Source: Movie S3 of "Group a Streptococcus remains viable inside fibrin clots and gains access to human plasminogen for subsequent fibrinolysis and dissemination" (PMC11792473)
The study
The authors mix group A Streptococcus (Streptococcus pyogenes, skin-tropic patient isolate AP53) with human fibrinogen, add thrombin to form a fibrin clot around the bacteria, wash away untrapped bacteria, and film the clot. They ask how the bacteria interact with the clot when human plasminogen is available. Plasminogen is the precursor of plasmin, a protease that can cut fibrin; the bacterial protein streptokinase can activate it.

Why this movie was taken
It films the isogenic mutant lacking streptokinase (AP53/ΔSK), in Todd-Hewitt broth with human plasminogen (7 µg/mL in the methods). It is a single greyscale differential interference contrast (DIC) view with no colour marker; the labelled fibrin is shown in a separate movie. Frames are 10 min apart at 37°C. The experiment ran for 10 h, but the printed clock in this file goes from 420 to 600 min. Scale bar 50 µm.

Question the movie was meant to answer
What do clot-embedded bacteria without streptokinase, and their arrangement, do over time when plasminogen is present?

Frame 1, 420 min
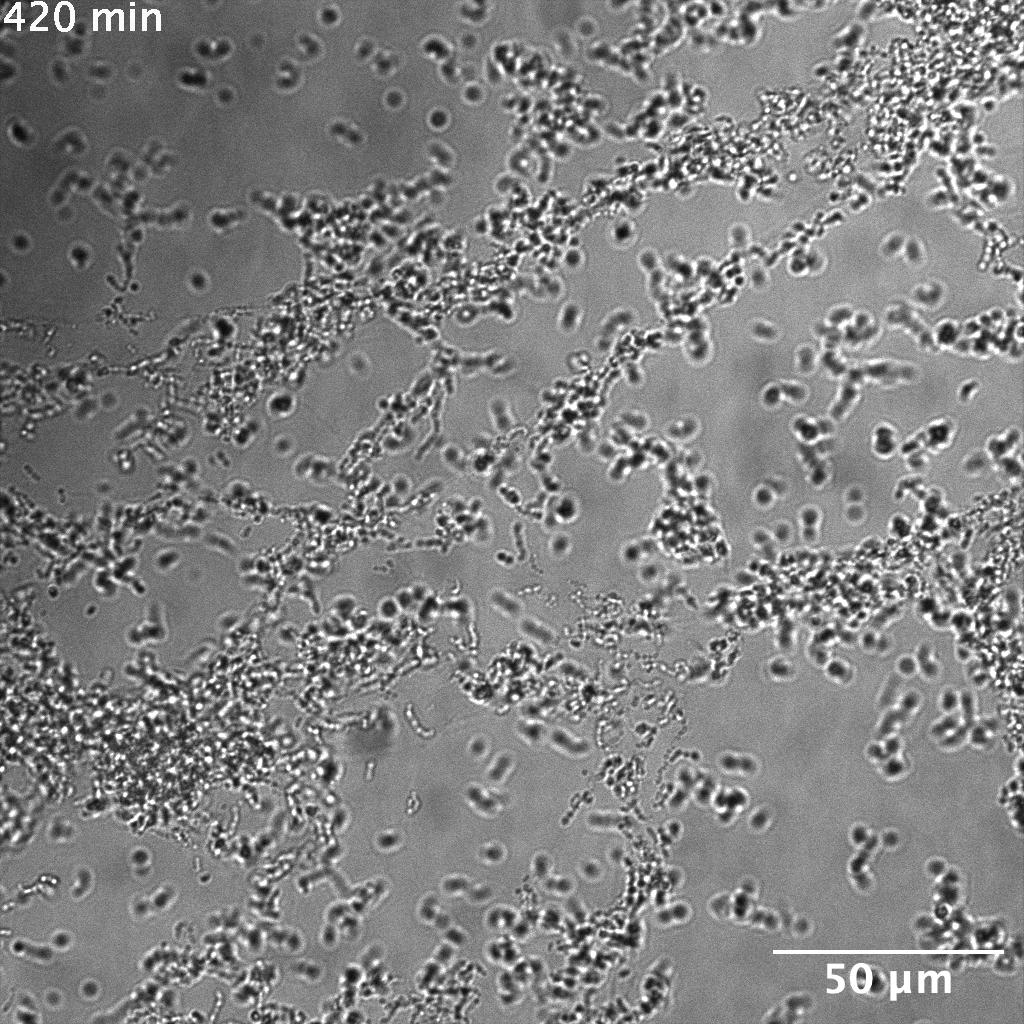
Streptococcus pyogenes cells sit in a fibrin clot, the meshwork thrombin makes by cleaving fibrinogen into monomers that polymerise into fibres. In wild-type bacteria, secreted streptokinase binds human plasminogen and makes it an active complex that generates plasmin, which cuts fibrin; AP53 is also known to capture plasminogen on its surface M protein (PMC9173704). This mutant keeps the substrate and the clot but lacks the activator, and streptococci have no motility of their own. The test is therefore whether the bacterial cords and the fibrin under them keep their layout, or whether the matrix gives way by another route.

By 420 min the cocci form short chains and dense clusters joined into branching cords, with sparsely populated spaces between them. Fibrin carries no signal in this view, but the labelled-fibrin movie of the same field shows thick fibrin bundles running along these cords and little fibrin in the spaces, so most of the bacterial pattern follows the fibrin scaffold. Whether the bacteria bound to the bundles, grew along them or drew fibrin together as clumps cannot be told, because the first seven hours are not shown. Many pairs and short chains lie in the fibrin-poor spaces, mostly blurred in the same dark-centred way, so many of them may share a plane out of focus, perhaps the dish surface, rather than hang throughout a gel. One frame cannot tell whether the network is stable; cords and bundles keeping their branch points would be the best evidence that it is.

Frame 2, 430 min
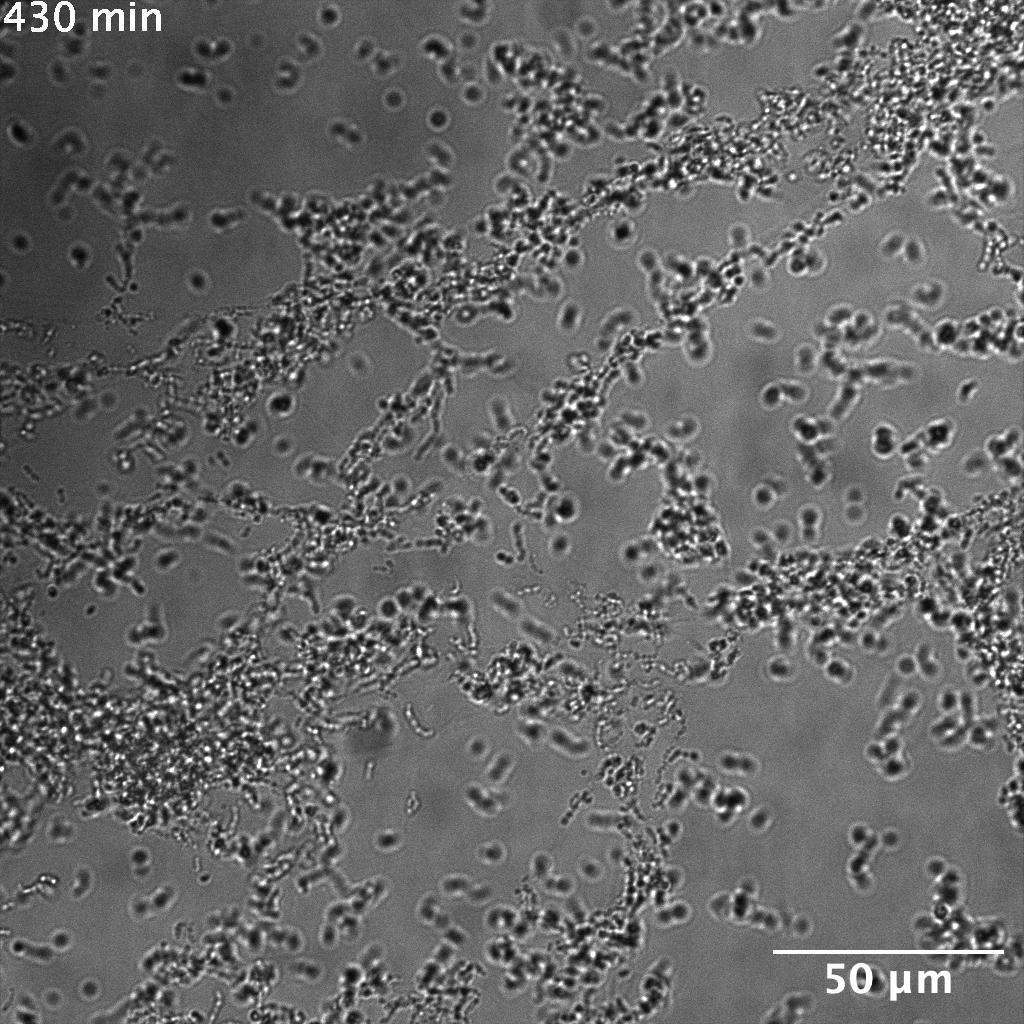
The bacterial cords are held in place. Cords, side branches and nearly all lone pairs and short chains keep the same positions and orientations across these 10 minutes. A free coccus about 1 µm wide would diffuse tens of micrometres in broth in that time, so the still cells must be restrained. In the cords the restraint is probably fibrin, which in the labelled-fibrin movie lies along them, and this fits plasminogen staying largely unactivated without streptokinase. The lone cells lie where little fibrin is detected, so sparse fibres or attachment to the dish could hold them equally well.

One small branched cluster, about 8 µm across at the edge of a dense clump, changes its pose while its immediate neighbours stay still. It is probably tethered at one end and free to swing in fluid, which shows that the space around it is not filled by a stiff gel.

The chains show no clear lengthening and the clusters no clear spreading. Group A streptococci growing fast in rich broth can double in well under an hour, so these cells are probably growing slowly or not at all, but one interval is too short to establish that. The overall dimming is a change in illumination, not a loss of cells.

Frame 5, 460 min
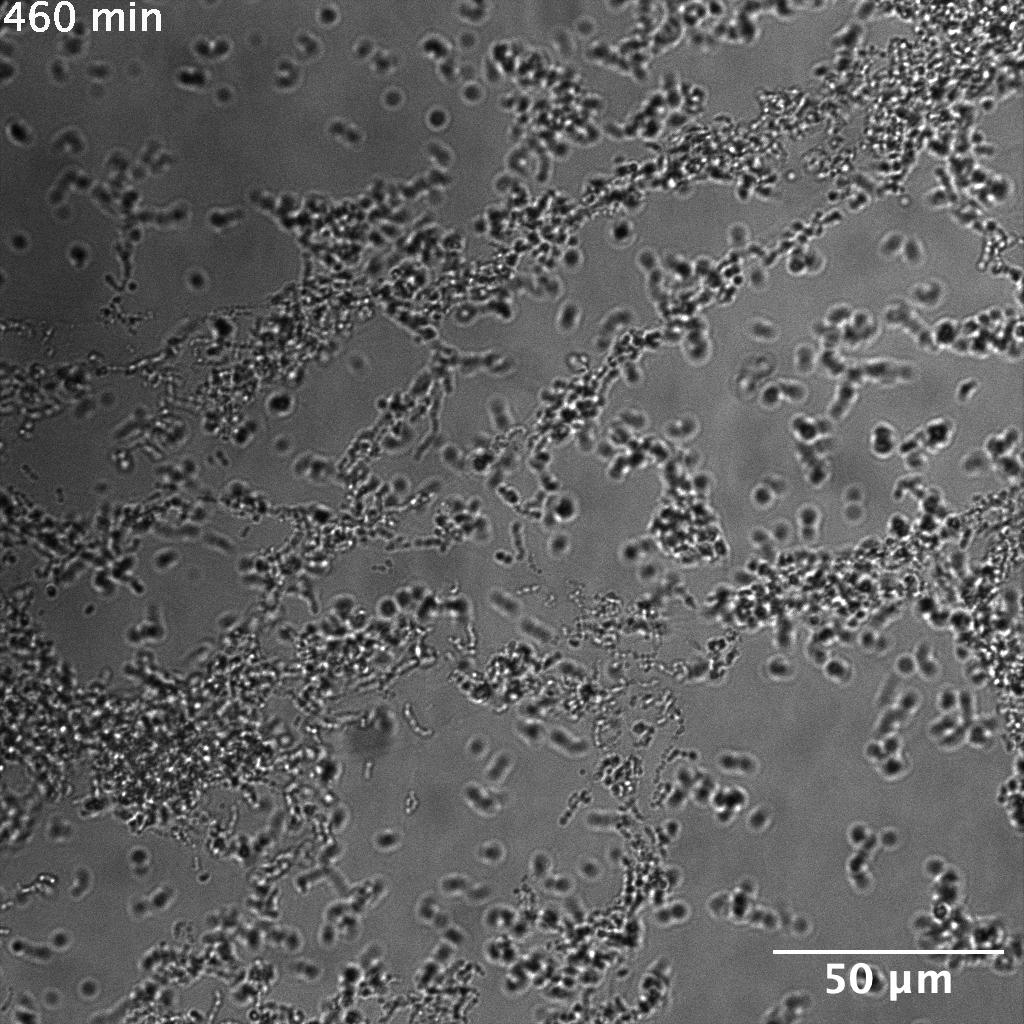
The scaffold still holds its bacteria while a few loose cells move through the fluid beside it. Over another 30 minutes the cords keep their branch points, and nearly all lone pairs and short chains stay in place. The tethered cluster at the edge of the dense clump keeps swinging without leaving. The sparse patch of fine chains in the middle of the network has slid about 0.2 µm relative to the rest since 420 min. Its labelled fibrin slides by the same amount, so this is slow creep of a strand and not cells coming loose.

Three arrivals show that not every cell is trapped. A single coccus-like body appears at 440 min between two lone pairs and is gone by 450. A second appears at 450 min beside the tip of a cord side branch, shifts by about 2 µm, and is still there at 460, as if caught by it. A faint, curled chain appears at 460 min beside a previously isolated pair near a branched cluster, too suddenly to be the pair's offspring. All three were probably carried in by fluid over or between the bundles. Their neighbours have not moved, so they do not show the clot giving way there.

The chains and cluster edges show no clear growth over 40 minutes in all. Crowding, acid and spent nutrients could explain this, though slow growth inside the dense clusters would be hard to see.

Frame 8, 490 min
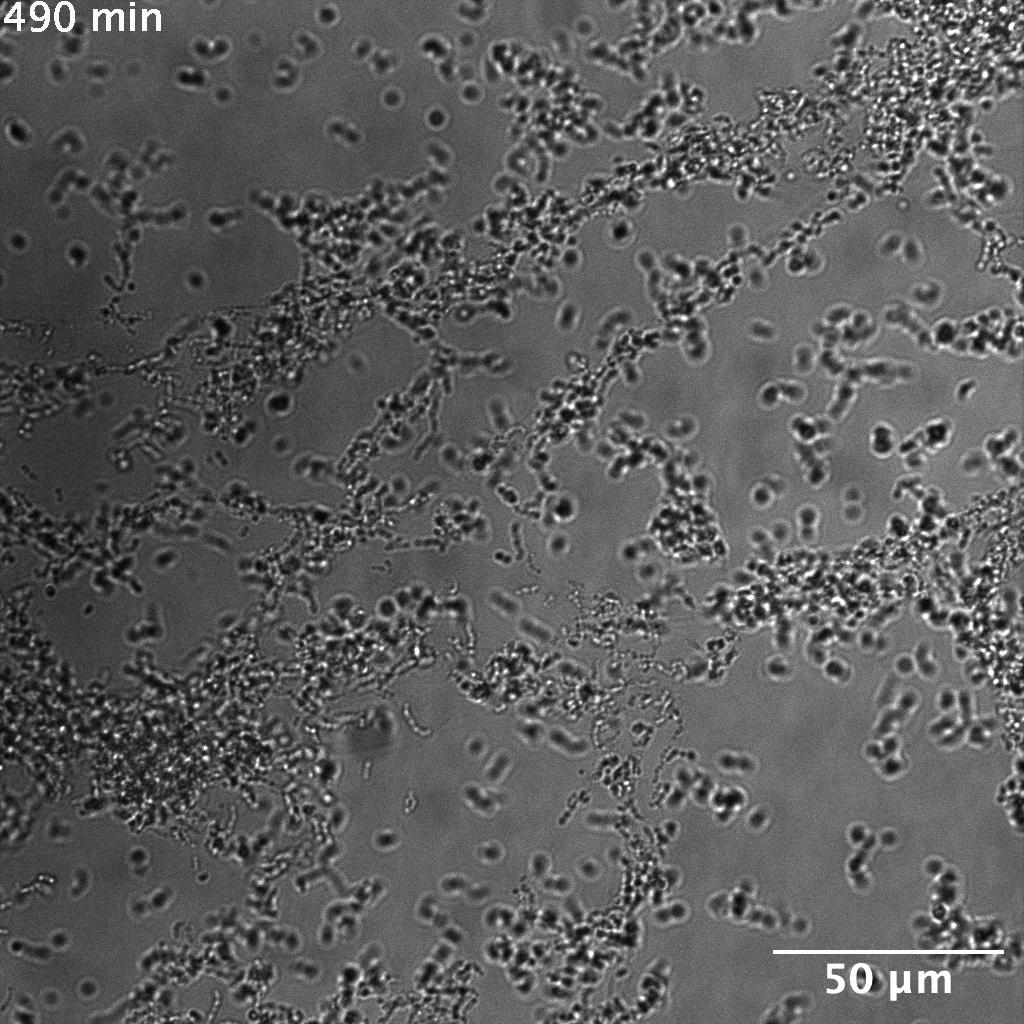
The fibrin-bound bacteria remain in place, now for 70 minutes. The cords keep their branch points, and almost all single cocci, pairs and short side chains hold their positions. The labelled-fibrin movie also keeps the bundles under the cords through this interval, as expected if most plasminogen remains inactive without streptokinase. It shows little fibrin in the open spaces, so the still cells there say less about the clot.

The curled chain has gone by 470 min, while the pair beside it has not moved. Such a short stay supports an untethered chain carried by fluid, probably at another depth. The coccus-like body that arrived at 450 min stays beside its cord tip, jittering by only about half a micrometre, so it has probably been caught there. The tethered cluster keeps swinging in place, and a small loop of cells on the flank of one cord gradually changes shape. These are motions of loosely attached cells; none is followed by its neighbours coming loose, as local lysis should produce.

The remaining chains and cluster edges still show no clear extension over a period long enough for at least one doubling in fast growth. Most visible cells are thus probably growing very slowly or resting, although DIC cannot tell resting cells from dead ones.

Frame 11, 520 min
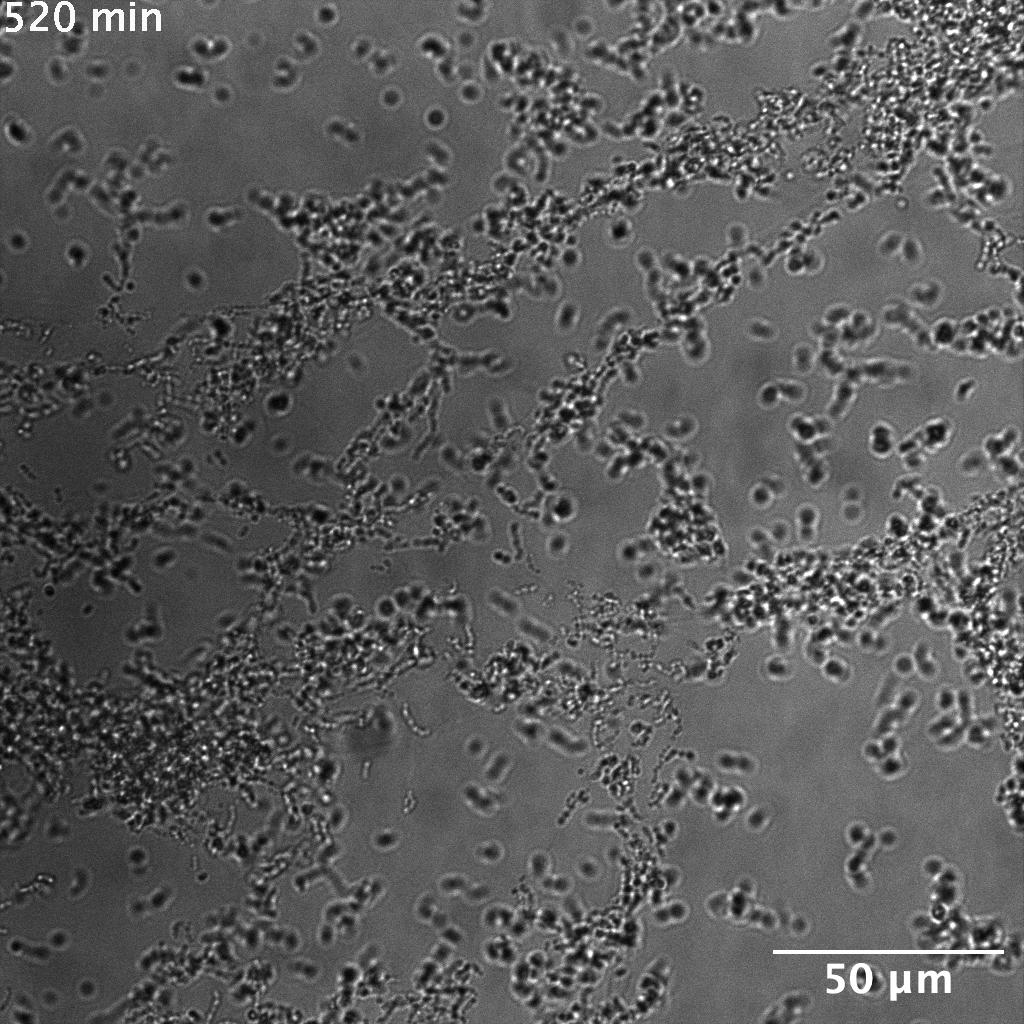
The cords and their branch points keep the same arrangement between 490 and 520 minutes, so the scaffold has now held for 100 minutes. The only obvious movement is in loosely attached cells: the tethered cluster still swings, and the captured coccus-like body still jitters beside its cord tip. No new drifting chain has appeared.

The length of this quiet period is informative. In other clots, fibrinolysis tends to feed itself: partly cut fibrin exposes C-terminal lysines that bind more plasminogen and promote its activation. In the companion wild-type movie with plasminogen, the bacterial cords are torn and rearranged within about an hour as the labelled fibrin disappears. Nothing of that kind happens here. The one group that does shift together, the sparse central patch, has crept only about 0.3 µm with its fibrin since 420 min, which looks like slow relaxation of a strand and not rupture. This fits little plasminogen activation without streptokinase, although slow cutting that leaves the bundles load-bearing would look similar.

The chains still show no clear lengthening, and cells do not visibly fade or disappear, so there is no sign of widespread autolysis either. The population is probably persisting in the clot with little net growth.

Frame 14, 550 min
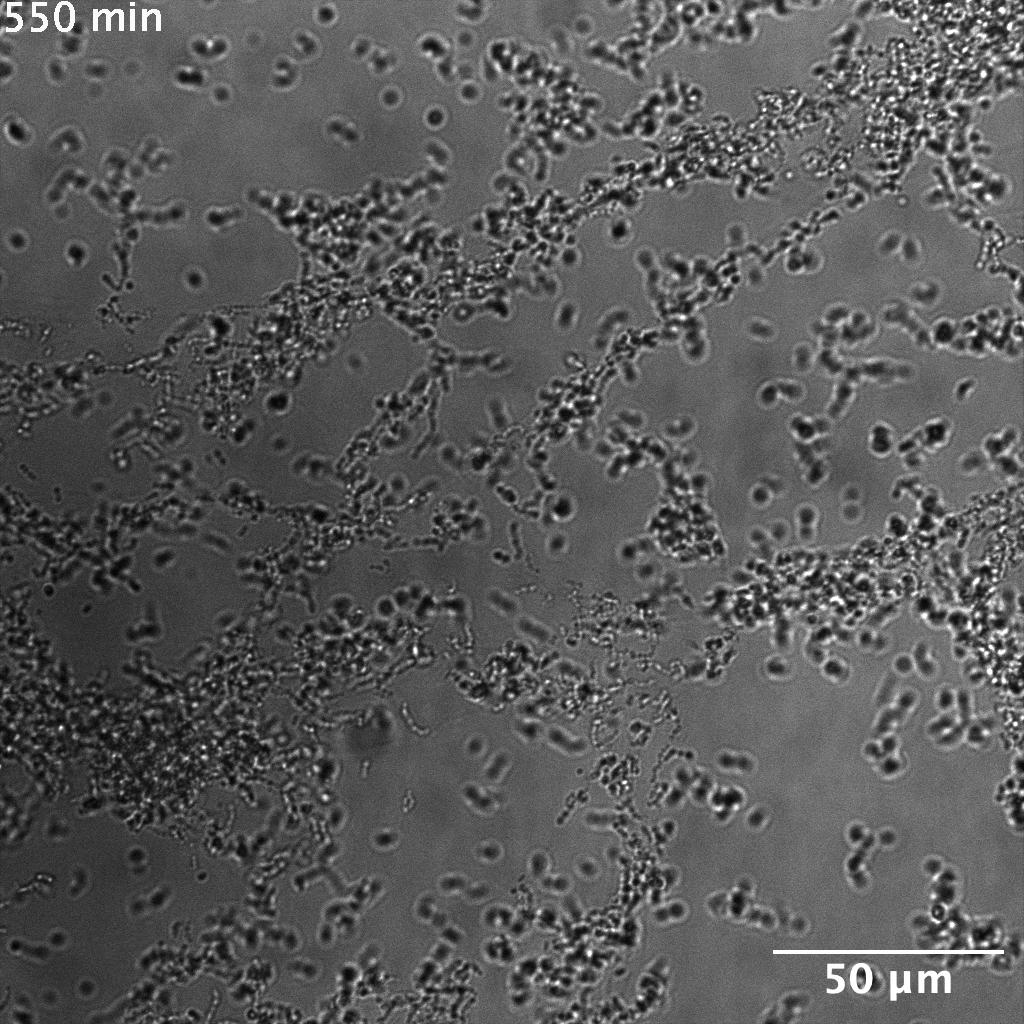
The scaffold did not visibly change between 520 and 550 minutes. Cords, thin side chains and lone cells keep their positions, extending the hold to 130 minutes, and the chains show no clear lengthening. The swinging cluster stays tethered and the captured coccus-like body stays beside its cord tip.

The continued hold also bears on routes that bypass streptokinase. Host activators such as tPA and urokinase were not deliberately added here, so plasminogen bound to fibrin or to the bacterial surface would probably stay mostly inactive. The bacteria could in principle attack the matrix directly: in other strains, the secreted cysteine protease SpeB rises as growth slows and can degrade host proteins, including fibrinogen. AP53, however, carries an inactivating CovS mutation, and strains lacking CovS function typically release little or no SpeB (PMC4072638). Whatever proteases this crowded population makes, they have not visibly broken a cord. The movie cannot show how much of the restraint is fibrin and how much is bacterial adhesion to fibres, to other cells or to the dish.

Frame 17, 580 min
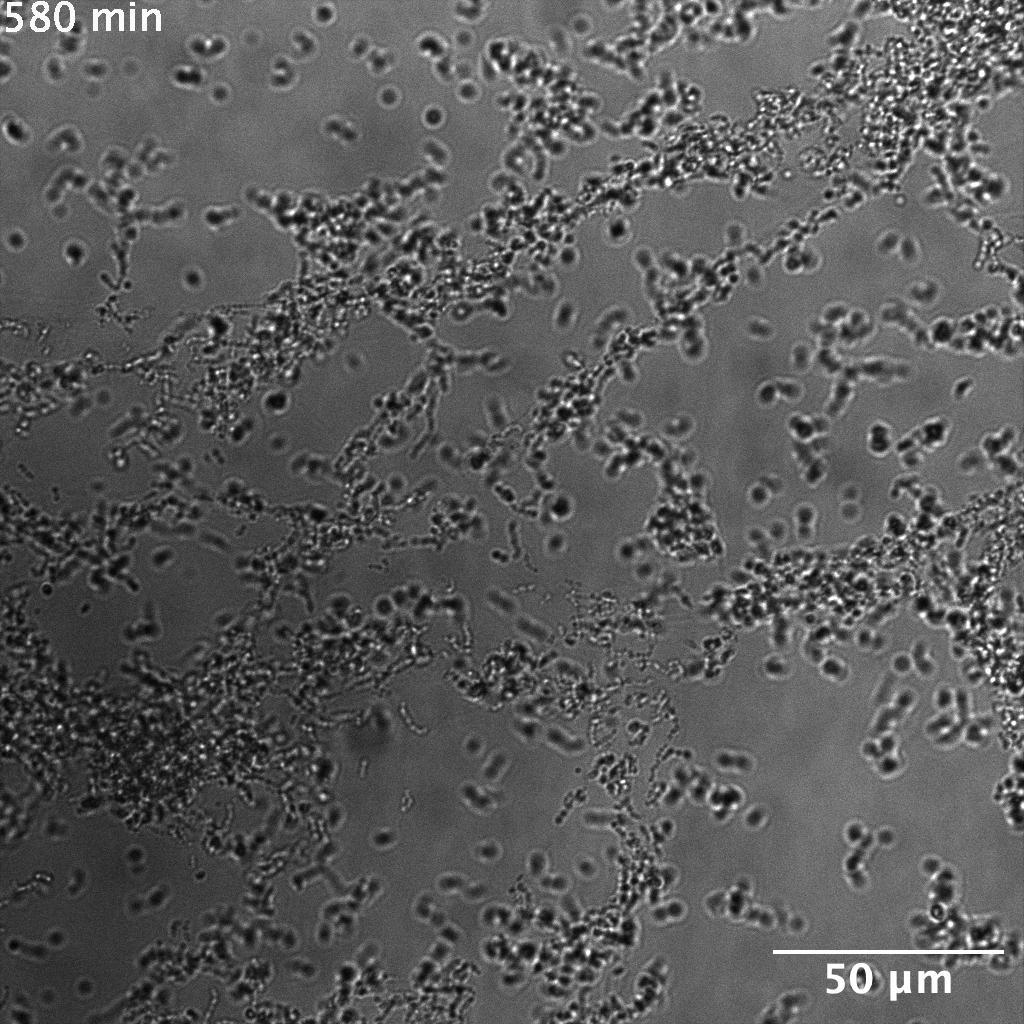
The scaffold did not visibly change between 550 and 580 minutes, so the cords have now held for 160 minutes. The cords, the thin bridges between clusters and the lone pairs keep their spacing. A shift of about 0.4 µm shared by the whole field is stage drift, not movement of the clot. Beyond that, the sparse central patch continues its slow creep with its fibrin, reaching nearly 0.5 µm since 420 min, and the tethered cluster keeps swinging.

The stability in depth is consistent with an intact scaffold, because cells in and out of focus stay about equally blurred and no cord sags. It is weaker evidence for the lone cells: in the companion wild-type movie, chains left after the labelled fibrin has gone also hold their places for hours, probably on a surface. The cords keeping their branch points is therefore the better sign that the bundles still bear load, as expected if plasminogen stays mostly inactive. Chains still show no clear lengthening, consistent with a resting population.

This movie alone cannot assign that stability to the missing streptokinase. The wild type with plasminogen does dissolve its clot in a companion movie, which supports the assignment; a mutant control without plasminogen would still be needed.

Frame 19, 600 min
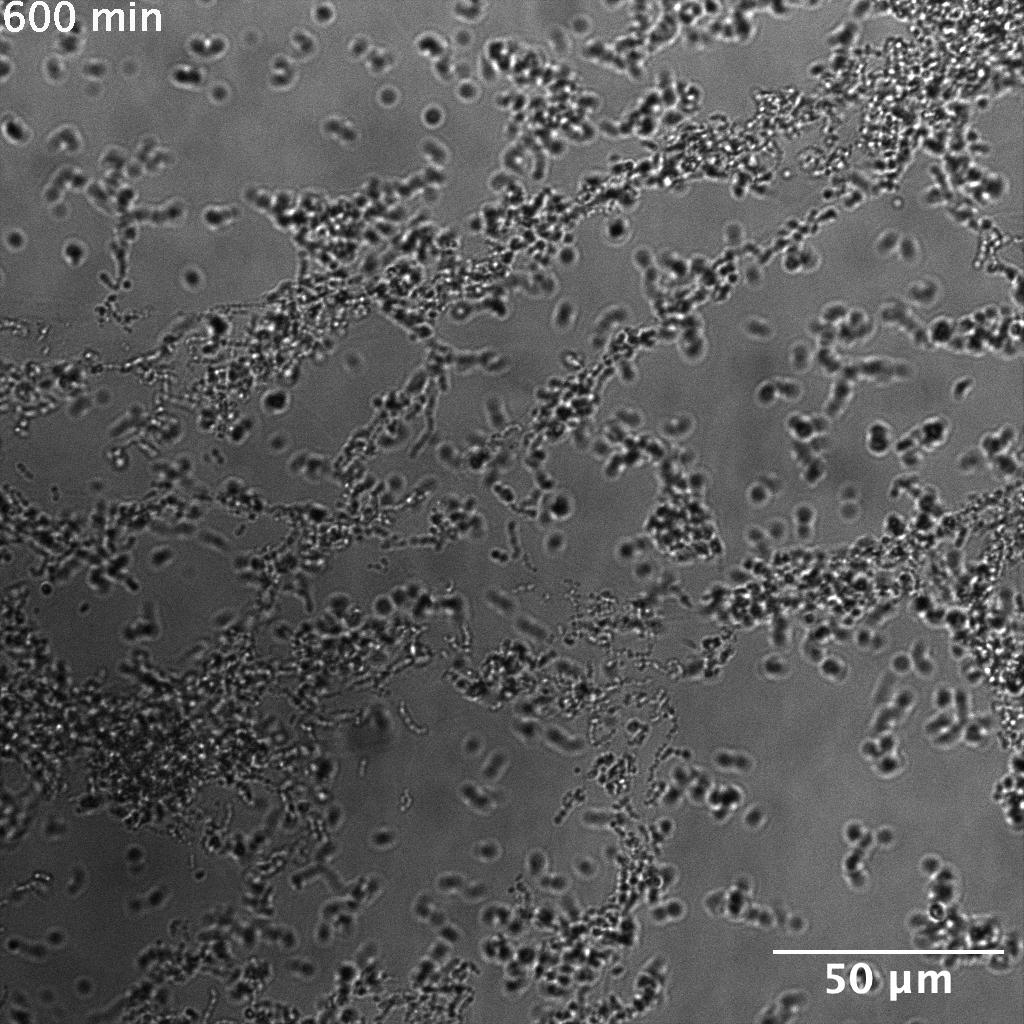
The scaffold did not visibly change between 580 and 600 minutes, so the cords end the experiment as they began this movie. Over 180 minutes the cords, their branch points and nearly all lone cells have stayed in place, with no clear chain growth. The exceptions are a few loose cells: the cluster that still swings on its tether, the coccus-like body held beside a cord tip since 450 min, two brief visitors, and about 0.5 µm of slow creep by the sparse central patch.

The labelled-fibrin movie of the same field shows what lies under this stability. Its bundles keep the same layout to 600 min, even as fine fibres within the sparse patch creep along with the bacteria. Their brightness falls by about a fifth, mostly in the first 30 minutes and in the dim spaces too, which is more like bleaching or a lamp change than loss of fibres. Fine, straight lines beside some cords in the present view may be such fibres, but thin chains or a scan artefact could look similar.

Without streptokinase, then, the fibrin bundles stay in place around a non-motile population, apparently resting, despite the added plasminogen. The branched arrangement was set up in the unseen first seven hours, so the movie shows that it persists, not how it formed. Slow cutting that leaves the bundles load-bearing remains possible.

